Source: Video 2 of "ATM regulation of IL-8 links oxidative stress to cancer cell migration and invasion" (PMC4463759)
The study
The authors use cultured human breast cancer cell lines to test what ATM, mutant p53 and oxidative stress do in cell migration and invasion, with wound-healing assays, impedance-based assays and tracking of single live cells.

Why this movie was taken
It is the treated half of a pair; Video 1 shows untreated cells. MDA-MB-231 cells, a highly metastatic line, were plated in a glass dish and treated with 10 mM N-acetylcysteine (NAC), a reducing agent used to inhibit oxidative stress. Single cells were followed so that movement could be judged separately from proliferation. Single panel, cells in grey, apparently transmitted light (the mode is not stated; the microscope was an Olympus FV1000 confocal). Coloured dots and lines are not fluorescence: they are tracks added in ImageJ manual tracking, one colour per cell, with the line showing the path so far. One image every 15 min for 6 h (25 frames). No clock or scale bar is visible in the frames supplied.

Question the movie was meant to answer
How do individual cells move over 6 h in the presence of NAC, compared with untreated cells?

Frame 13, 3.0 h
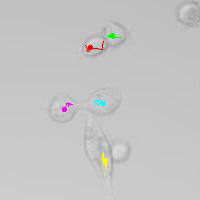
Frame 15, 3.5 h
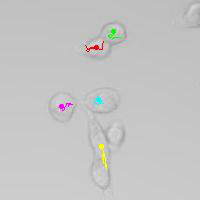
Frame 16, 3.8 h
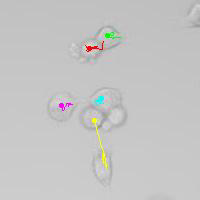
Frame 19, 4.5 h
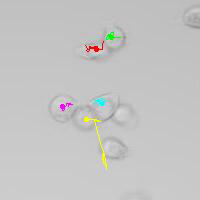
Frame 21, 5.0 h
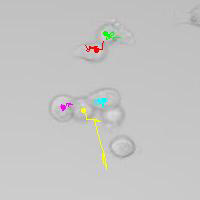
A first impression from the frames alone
Possible identity swap that would remove the only large tracked displacement. Seen: from about 2.5 to 3.0 h the newcomer's front lies at the joined cells. By 3.2 h a forward cell still has a front there, and a rounded body lies at the rear. My notes took this as the newcomer leaping back more than a body length. Inference: it is also possible that the newcomer kept its front anchor and the original spindle cell rounded at the rear. No backward leap is then needed, and the track moves onto the newcomer before the 3.5-3.8 h jump. The untracked lone cell at 6.0 h, which lies within about one rounded-cell diameter of the spindle cell's start, would then be the tracked cell. All five treated cells would end near where they began. Against a swap, the forward cell at 3.2 h appears to keep the long straight flank and rear process of the spindle cell.

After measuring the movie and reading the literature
One tracked cell's identity is uncertain after overlap
Two cancer cells overlap in this movie and images taken 15 minutes apart cannot prove which one the tracker then followed; the evidence leans towards the right cell, and a mistake would change where the cell ended up but would not shorten its measured path.

The test that would decide this, following a label or granule through 3.0-3.25 h, cannot be run on frames 15 min apart at about 0.8 um per pixel. My substitute, outline matching, came out mixed. I therefore cannot settle identity and only lean towards no swap (about 70%).

The scene itself is real: one event, involving one of five tracked cells. A newcomer crawls in from the left and lies along the front of a stationary spindle cell from about 2.2 to 3.0 h. One frame later there is a narrow forward cell and a rounded body behind. The track stays with the forward cell, jumps 27 px as that cell rounds, and ends 46.7 px from its start; the other four end within 11.4 px.

For no swap: the spindle cell had a front process there before the newcomer came; the forward cell's right edge lies 0-2 px from spindle-only frames and 2-3 px from newcomer frames; a flank line persists separately from the rear body; and the late lone cell spreads sideways as the newcomer did. Against: the forward cell's left edge and width are closer to the newcomer's; the rear part of the flank line is faint and may be a retraction fibre; the newcomer would have to step 32 px, having never exceeded 15 px, whereas a swap needs 13 and 19 px; and at 3.75 h the rear cell is spindle-shaped near the spindle's old place. A contraction onto a rear attachment could explain the long step, but that mechanism is untested.

What matters more is the consequence. A swap would reduce this cell's net displacement to about 10 px, as the first reader said, but its path would be about 135 rather than 118-120 px (partly by eye). The paper reports speed and path, so a swap in this track would not create the reported slowing; correcting it would slightly lengthen this treated path. I tested no other cell behind those averages.

Similar contacts are not specific to NAC: one of four other movies, the siNC control, clearly shows two cells side by side with crossing tracks, and untreated Video 1 has ambiguous overlaps.

The paper shows the yellow path in Fig 2F but not the decisive frames; Fig 2 supplement 1 has only wound closure. Swap errors and their small effect on average displacement are known (PMC2858025). What is left is a caution about one published track.

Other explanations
(a) Swap at f13-14: newcomer keeps its front, spindle rounds at the rear, track transfers (about 22%). For: smaller steps, left edge and width at f14, rear cell's place and shape at f16. Against: right edge, persisting separate flank line, neck spot, late behaviour of the lone cell. (b) Swap at f14-16 while the outlines join at a waist near y=155 (about 5%). For: largest track jump is there. Against: f15 front part and f16 sphere share the contact site. (c) The loose round cell becomes the sphere (about 2%). Against: seen separately on the right at f13-16. (d) Drift, splice or compression artefact (about 1%). Against: uniform frame differences; joined cells stay in place.

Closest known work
Nearest: PMC2858025 (opened): counts swap errors between tracked cells (3-17 per automated sequence), highest in the fastest cells, and says swaps matter little for average displacement. Same: identity swaps and their small effect on step-based averages. Differs: automated tracking, pancreatic cancer cells. PMC13251996 (opened): sparse sampling makes correspondence ambiguous; includes MDA-MB-231 with nuclear labels at 10-15 min. PMC5161303 (opened): models cells walking past each other and cites this for MDA-MB-231 on stripes; the cited PMC4850354 could not be opened. Left as new: only this instance, one uncertain identity in one published example track.

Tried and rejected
Outline matching: mixed, right edge favours the spindle cell, left edge and width favour the newcomer; f15 left edge also matches newcomer frames (0-2 px) better than spindle-only (4-6 px). Rounded-cell radius: newcomer 10.5-11 px when round (8-8.5 by a poorer fit at f1-2), sphere 9-11.5, lone 8-11; not discriminating. Patch correlation of the f14 front: 0.43-0.56 with spindle-only frames, 0.18-0.19 with f10-11, but 0.51-0.53 with f12-13 and inconsistent offsets; weak. Dark spots: both cells have one toward the front. Rear line at f15-16 (x=109) lies on the rear body's own edge, so it does not identify a cell. Automated dots in Video 1 gave 52-56 px jumps for yellow and magenta; those values are not used.

